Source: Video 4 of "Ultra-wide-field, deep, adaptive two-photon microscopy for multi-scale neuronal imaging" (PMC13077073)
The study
The authors build a two-photon microscope with a very wide field of view (8 mm across) and test it in living mice, imaging brain structure and neuronal calcium activity at different spatial scales, depths and frame rates.

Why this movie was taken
It is part of the tests of calcium imaging in several separate cortical regions at once. The mouse is awake and head-fixed, with a 5 mm cranial window. Cortical neurons express a calcium indicator under the Thy1 promoter (GCaMP6s according to the text for this set of experiments; brighter when calcium rises). Greyscale shows indicator fluorescence. The four panels (2 × 2) are four independent regions spanning both hemispheres; which panel is which region is not stated. Each region is 500 × 500 µm (500 × 500 pixels, about 1 µm per pixel), at a depth of 250 µm, acquired at 7.07 Hz. The frames carry no clock or scale bar, and playback speed is not stated; many frames of the file are duplicates.

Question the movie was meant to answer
What calcium activity of individual neurons, if any, can be followed in four separated cortical regions recorded together at this frame rate?

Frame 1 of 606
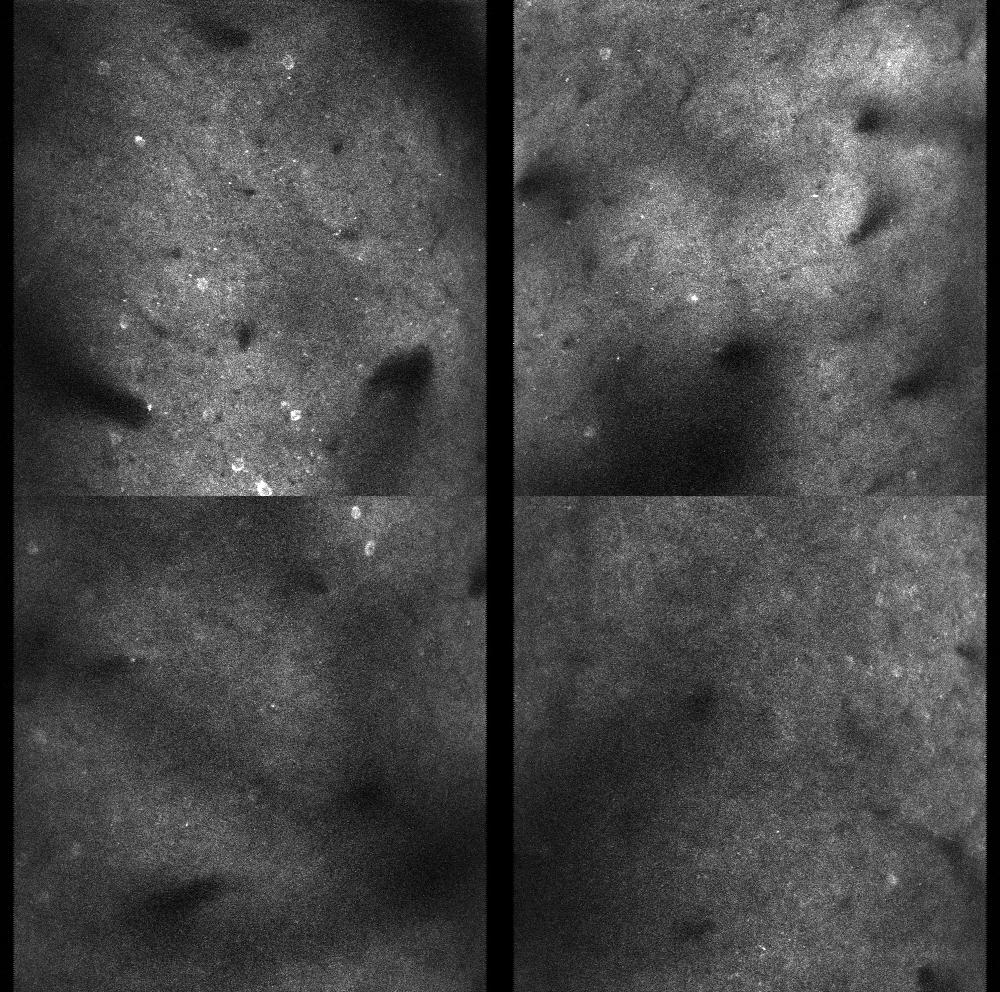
Four patches of cortex in both hemispheres of an awake mouse are being watched together, 250 µm down, a depth that in mouse cortex usually falls in layer 2/3. Thy1 drives the indicator mainly in a subset of excitatory pyramidal neurons. When such a neuron spikes, voltage-gated channels admit calcium, GCaMP6s binds it and brightens within a few hundred milliseconds, then fades over a second or more as calcium is cleared. Sampling at about 7 Hz should therefore catch firing bursts but not the timing of single spikes. The experiment asks whether individual neurons can be followed this way in all four regions at once.

Now, most of the signal is a diffuse haze of neuropil, the mesh of dendrites and axons, with scattered bright puncta that are probably processes cut in cross-section. Few somata stand out: several in the upper-left region and a bright pair in the lower-left one, many as rings because the indicator is largely kept out of the nucleus. Blood vessels lack indicator and appear as dark gaps, while the broader dark areas are probably shadows of vessels nearer the surface, which would hide activity beneath them. A single frame cannot separate active neurons from those with high expression or resting calcium.

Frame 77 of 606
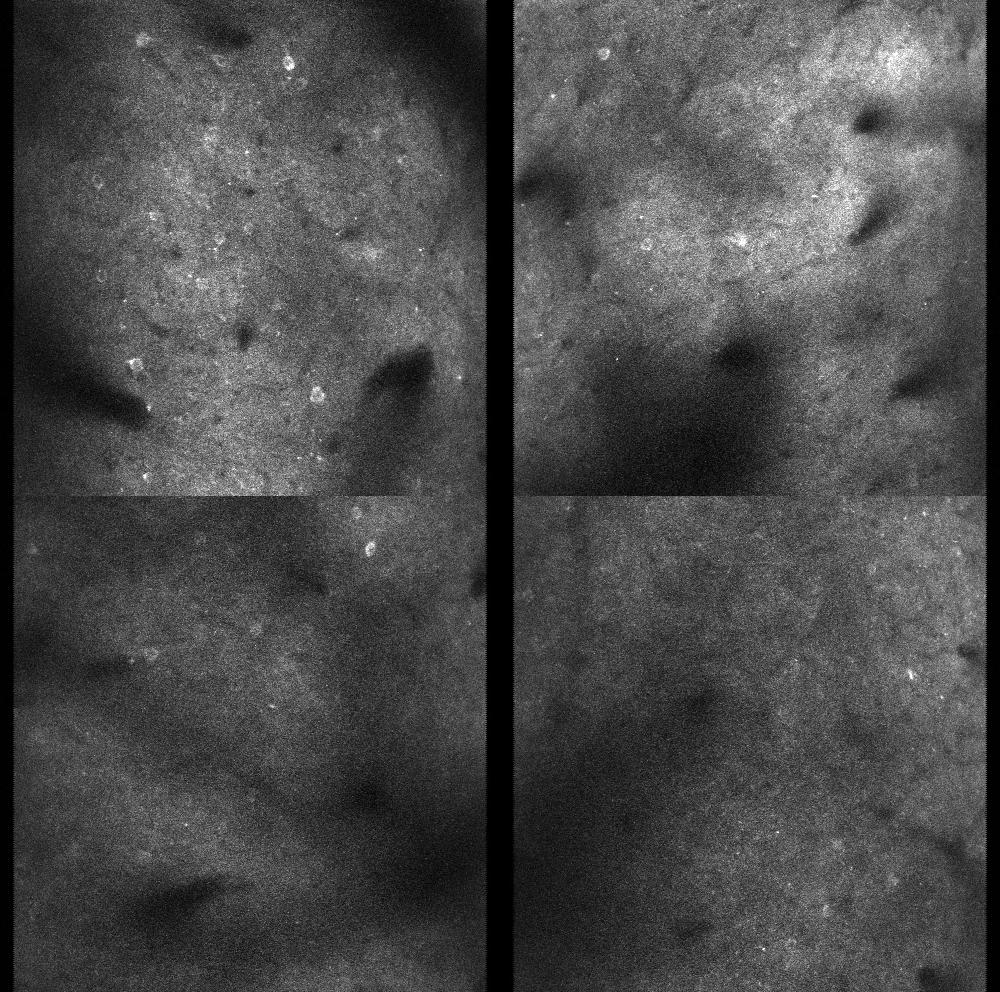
Individual neurons are now firing in turn, with different sparse sets of cells active at different moments. In the upper-left region, the bright somata near its lower edge have faded and others have lit up elsewhere, some of them repeatedly in the same place. Vessels and fine puncta hold their positions, so calcium transients explain this turnover better than movement or a focus shift. Most transients fill a single image and are largely gone in the next. As somatic signals in Thy1-GCaMP6s mice take about 0.4 to 0.65 s to halve (PMC4177405), successive images are probably about a second or more apart, not consecutive 7 Hz samples.

Sparse firing is interrupted early by a brief event that spans all four regions. Around frame 21, roughly 15 to 25 sites brighten at once in each region, and lower-left neuropil rises by about 12%, then most fade by the next image. Midway, at least five upper-right somata brighten together. Because the plane stays put, shared input probably recruits these groups, although behaviour is not shown.

In the lower-left pair, one neuron dims while its neighbour stays visible, perhaps through repeated firing or high resting fluorescence.

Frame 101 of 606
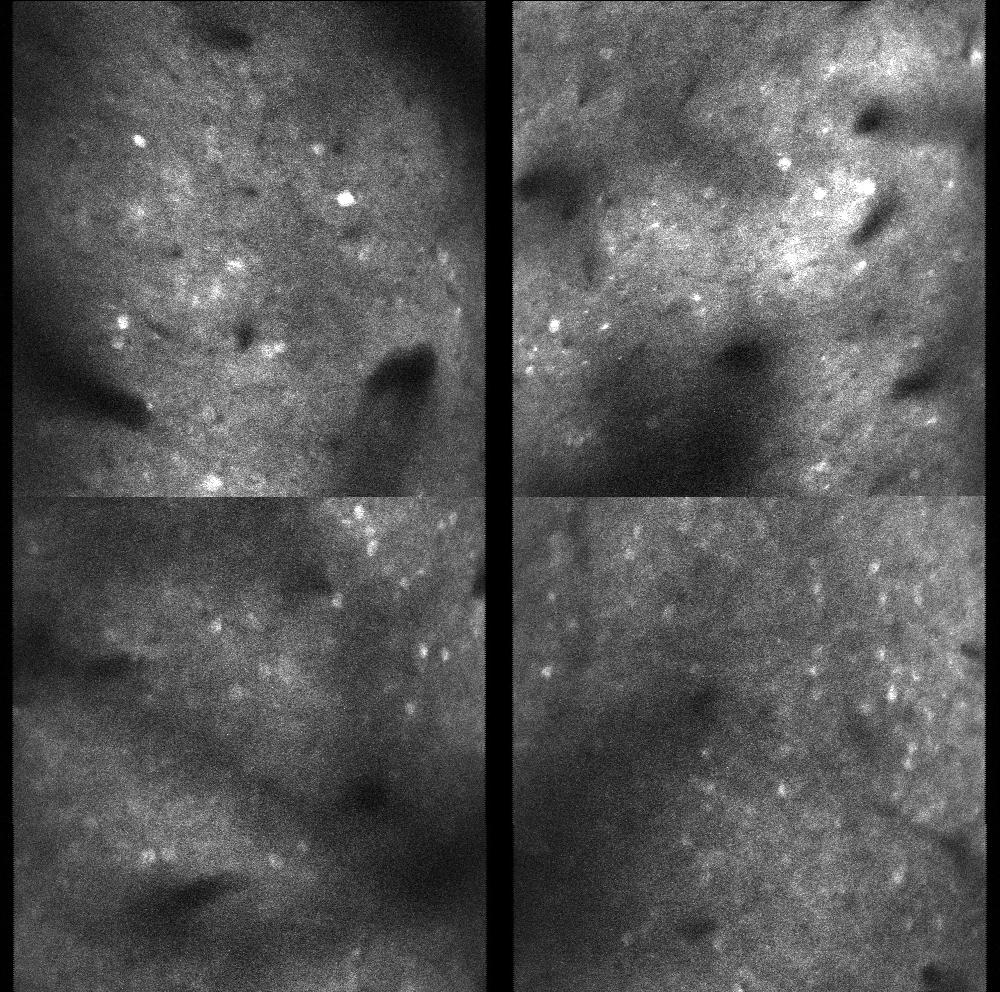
The cortex moves from a local burst to a broad, near-simultaneous rise in all four regions. First, around frame 79, the upper-left region fires as a group: some thirty sites light together and its neuropil brightens by about a fifth, then subsides over the next images. The other regions hardly join, and puncta stay in place, so this is strong local recruitment.

Near frame 97, about twenty sites light in each region within one image, and neuropil rises, most in the lower-left. By frame 101 dozens of cells are lit across both hemispheres and neuropil is up by about 15 to 28% everywhere, so calcium is probably rising in many dendrites and axons. Such breadth favours a shared drive. In other awake mice, large populations across cortical areas change together with movement and arousal (PMC11136495), but behaviour is not shown here.

The tissue then moves. From frame 99 the field slips by a few micrometres, puncta vanish and somata look filled rather than ringed. The first rise comes one image before this displacement, so movement of the plane did not create it. Once the plane has shifted, the turnover of individual cells is uncertain.

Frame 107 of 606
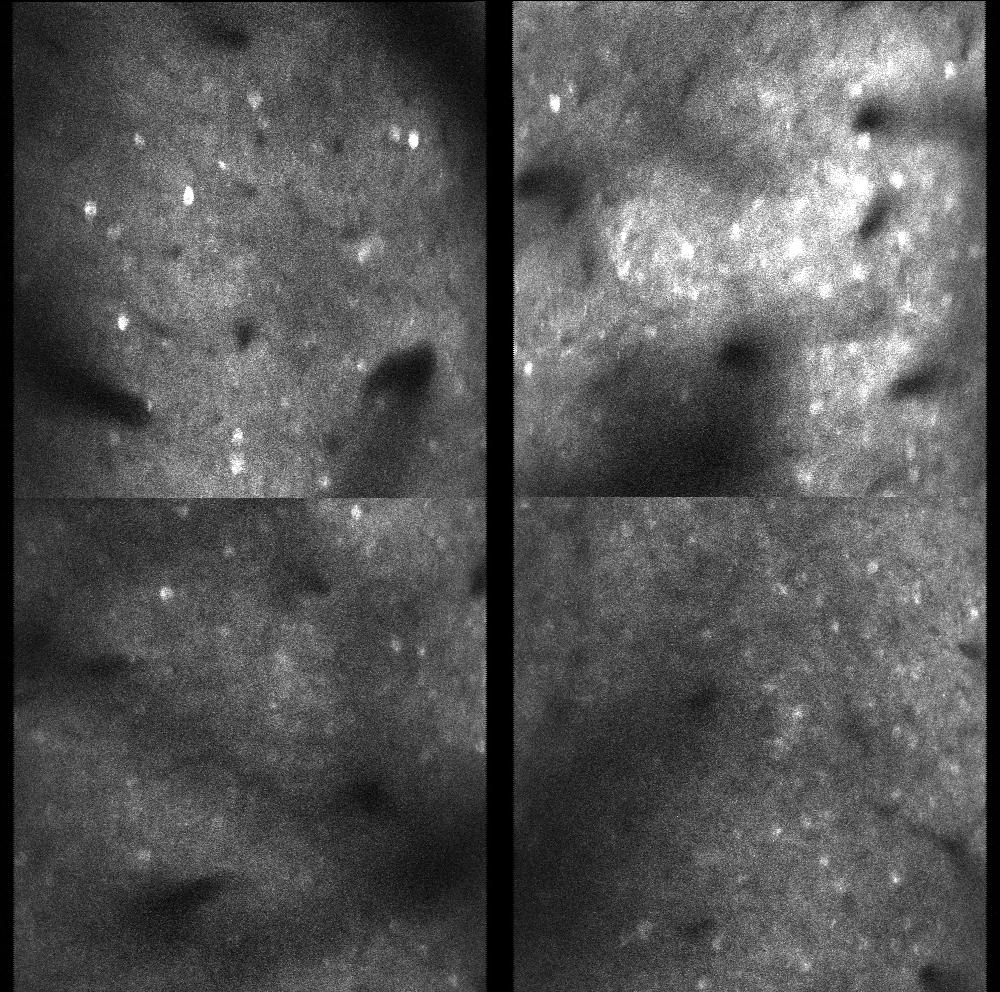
The calcium rise persists in all four regions, but the upper-right region now outgrows the others. Its neuropil climbs from about 20% to over 30% above rest while successive somata light within it, so many dendrites and axons are probably carrying calcium along with the local cell bodies. This could reflect strong long-range input, local recurrent excitation or both. Elsewhere the neuropil eases from its first peak yet stays about 10 to 20% above rest, so one widespread state continues at unequal strength.

In the lower-left, many active neurons fade and others replace them. The lower-right keeps dozens of bright cells, at first along one side, then spread across the field. The upper-left keeps a similar level of activity, and several of its somata stay bright from image to image.

Many cells are stretched in the same direction and the field is displaced by up to a few micrometres, so the brain is moving. Some cell turnover is therefore probably a plane change, and a plane nearer the surface would brighten every region somewhat. The stronger rise in the upper-right exceeds that common part and is the better evidence for local activity.

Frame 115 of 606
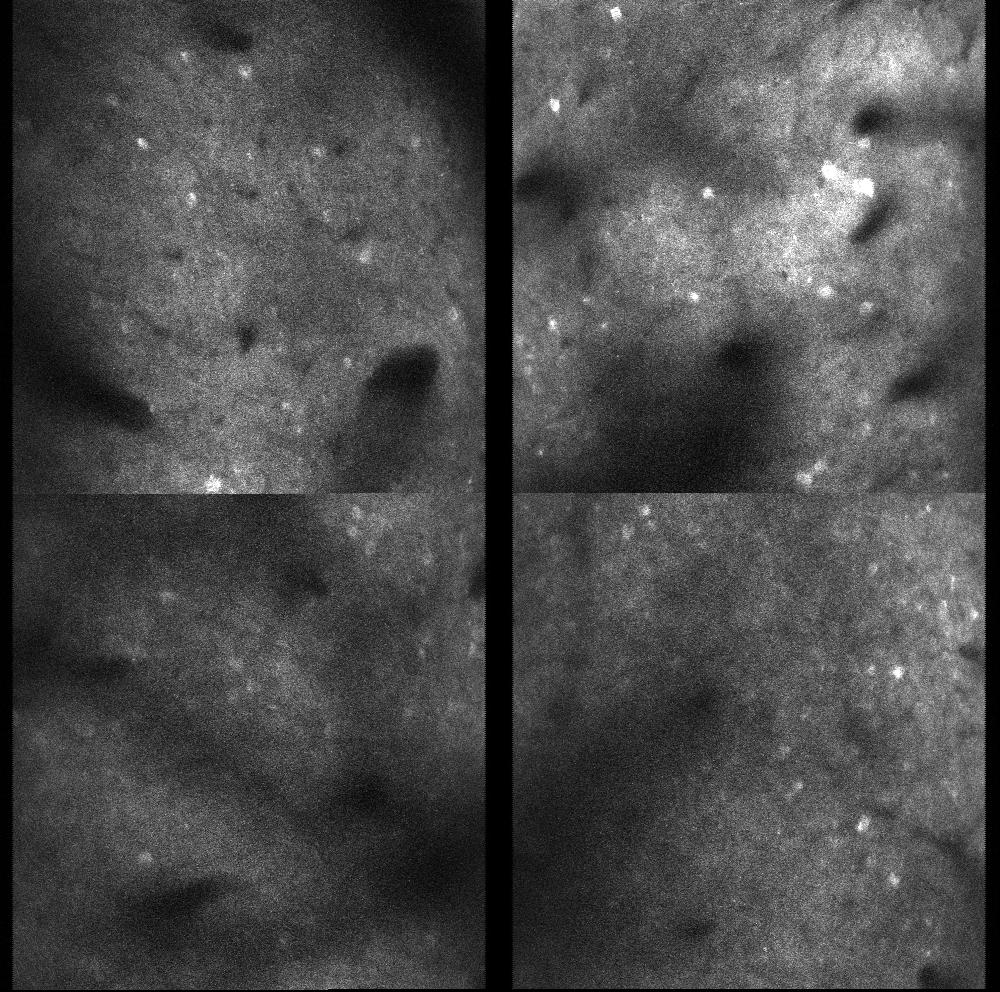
The broad calcium rise ends in all four regions at nearly the same time. Upper-right neuropil steps down from its peak, holds for a few images, then falls sharply at the end; the other regions stay raised until frame 113, and upper-left and lower-left drop almost to rest by frame 115. A common input probably weakens, and pumps and exchangers then clear calcium from dendrites and axons.

Some neurons in the upper-right diverge from this decline. A soma beside a vessel brightens strongly and a close neighbour joins it late; both are still bright at the end. Shared input or a direct connection might explain the pair, but the movie cannot tell which.

In the upper-left region, three or four neurons stay bright for several images, then fade, as new ones light near the lower edge. The lower-left brightens once more just before it subsides. The lower-right loses much of its scattered activity, and then a few somata brighten.

The tissue briefly steadies near frame 109, when puncta and rings return, but moves strongly again at frame 113. Cells lost at that point may have left the plane.

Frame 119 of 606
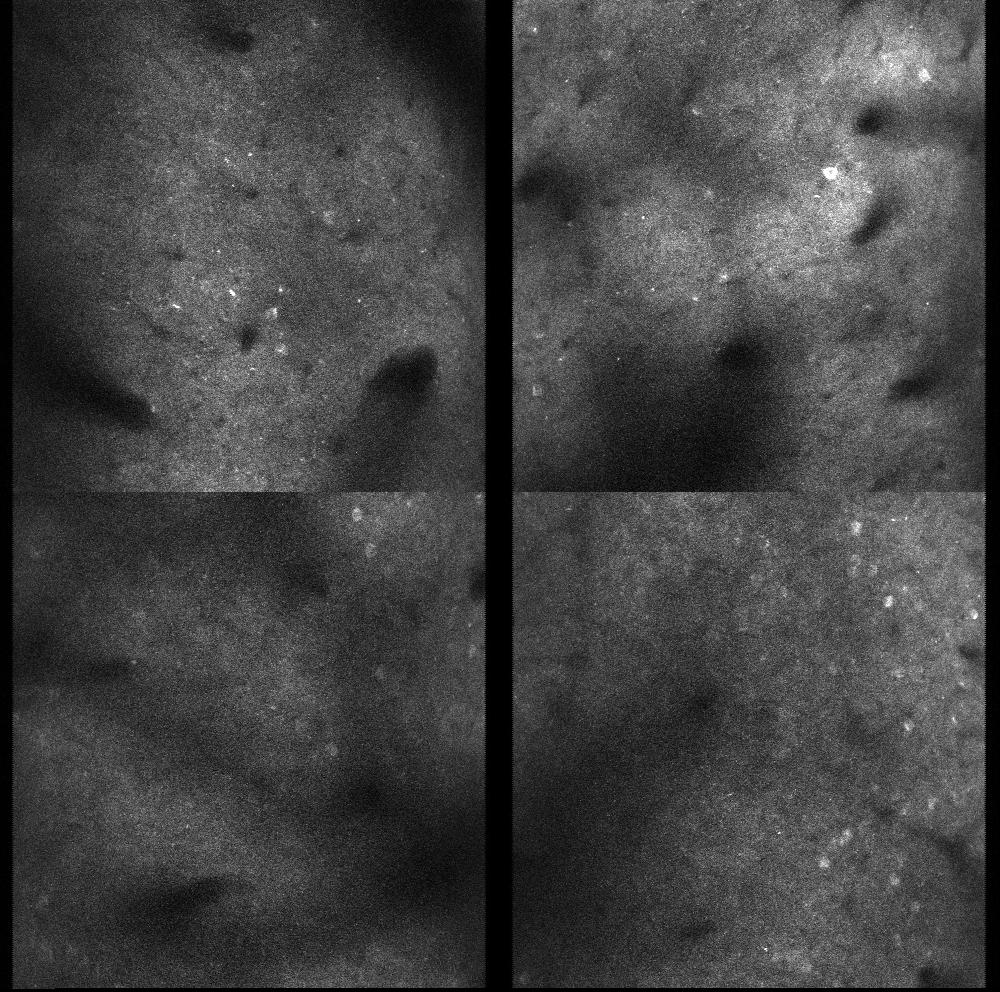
The widespread calcium rise finishes, and the pair beside the upper-right vessel separates. Neuropil and the neighbour dim first, while the other soma stays bright and ends as a clear ring. That cell is probably still firing or clearing a larger calcium load, so the pair's firing is not tightly coupled.

Neuropil dims in all four regions, and in three of them it ends slightly below its level before the episode. Lower firing after the burst could explain that, as could more blood absorbing light or a plane that has not fully returned; the movie does not separate these.

Most other bright somata in the upper regions then go dark. Puncta reappear only partly and gradually over these images, so refocusing may remove some cells, but the simultaneous fall of neuropil in every region favours ended firing for many.

Cells that stay visible are safer to follow. In the upper-left, a soma near a small vessel flares, then weakens; in the lower-left, two near the upper edge persist. The lower-right still shows scattered active somata, but mostly different ones.

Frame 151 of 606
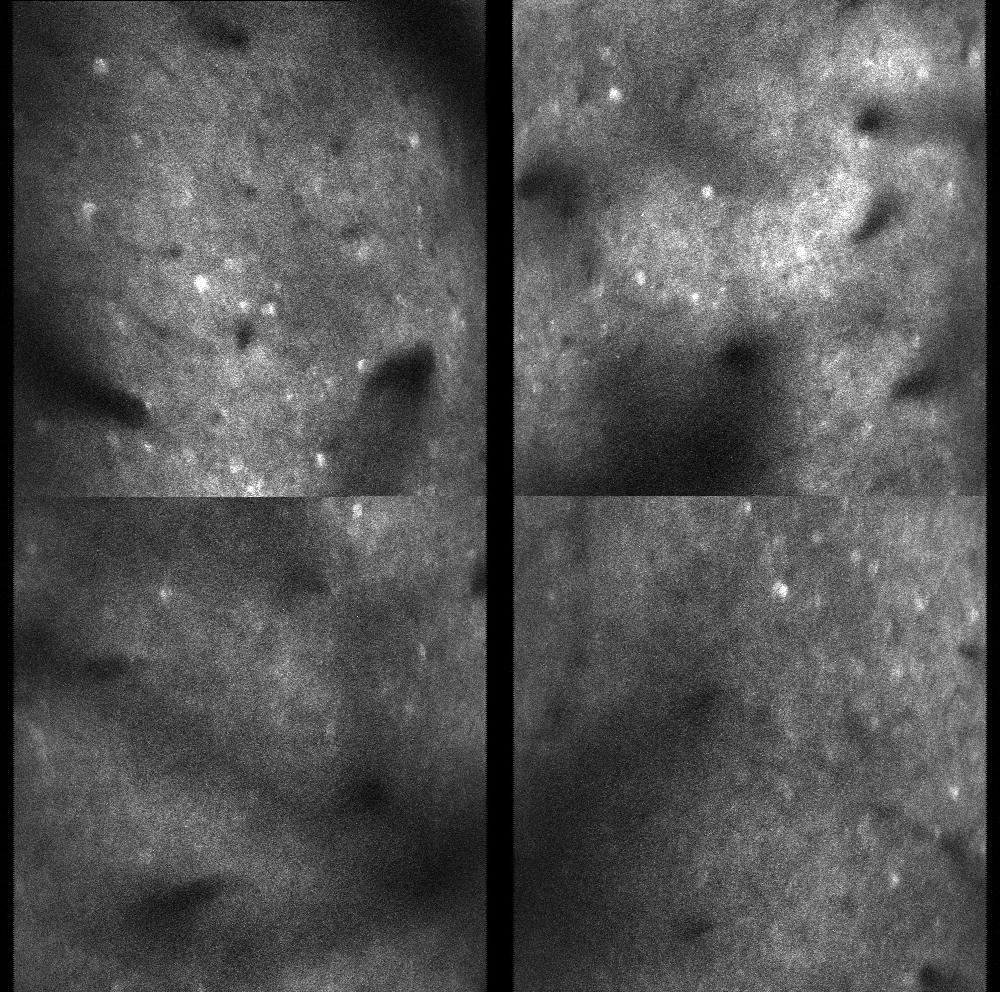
The cortex first returns to sparse firing, then all four regions brighten abruptly. While fine puncta recover and hold steady, single neurons take turns in the upper-right region. The bright cell beside the vessel goes dark, and a soma at the top edge of the brighter neuropil fires repeatedly. A mid-field upper-left soma brightens and stays bright for several images.

In the last image, neuropil rises by about 16 to 25% in every region, most in the lower-left, and many filled somata appear together. At that same step puncta vanish and cells stretch in one direction, as in the earlier broad episode. The brain has probably moved, and an arousal-linked or movement-linked calcium rise may accompany it. Because both arrive in one image, their order cannot be read here, and a plane nearer the surface could supply part of the brightening.

Cells that span the step favour some real activity: the upper-left mid-field soma was already bright, and the repeatedly firing upper-right soma lights again. In the lower-left, one neuron near the upper edge stays bright throughout.

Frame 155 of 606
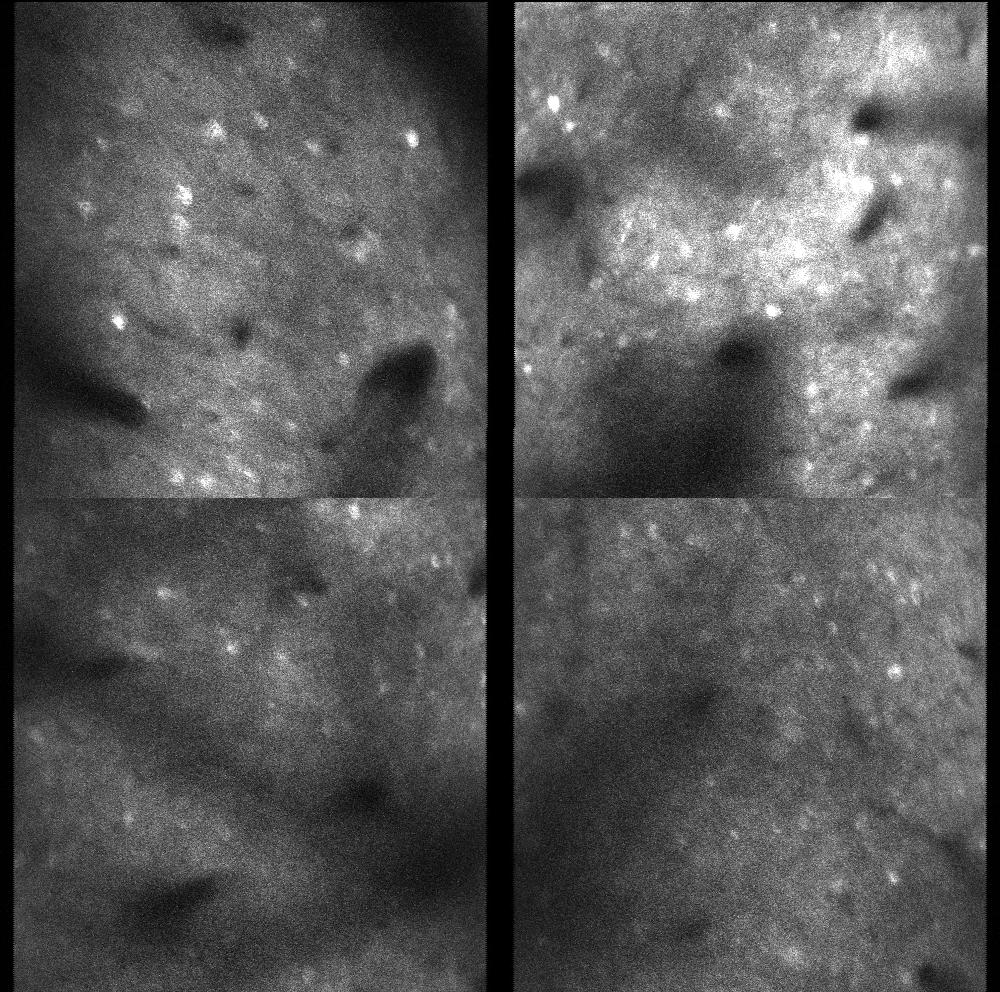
The broad rise is sustained in all four regions and becomes strongest in the upper-right, where neuropil doubles its gain to about a third above rest and more somata light within it. The other regions keep neuropil about 17 to 23% above rest. The same sequence, a shared rise followed by a larger upper-right one, occurred in the earlier broad episode. A recurring common drive, perhaps linked to movement or arousal, may therefore be amplified by extra input or local excitation in this region. The neuropil is brightest beside a vessel, where it was already bright, so expression and vessel shadows may shape that pattern.

Cells within the region follow different courses. A soma near the upper left of this region flares and stays bright, with a neighbour joining later; another, at the neuropil's left edge, flashes and fades.

In the upper-left region, several newly lit somata persist while an earlier bright one is lost; in the lower-left, a few join two persistent cells; in the lower-right, the brightest vanishes and others appear. Stretching and a field shift of several micrometres show ongoing motion, so this turnover may partly be a plane change.

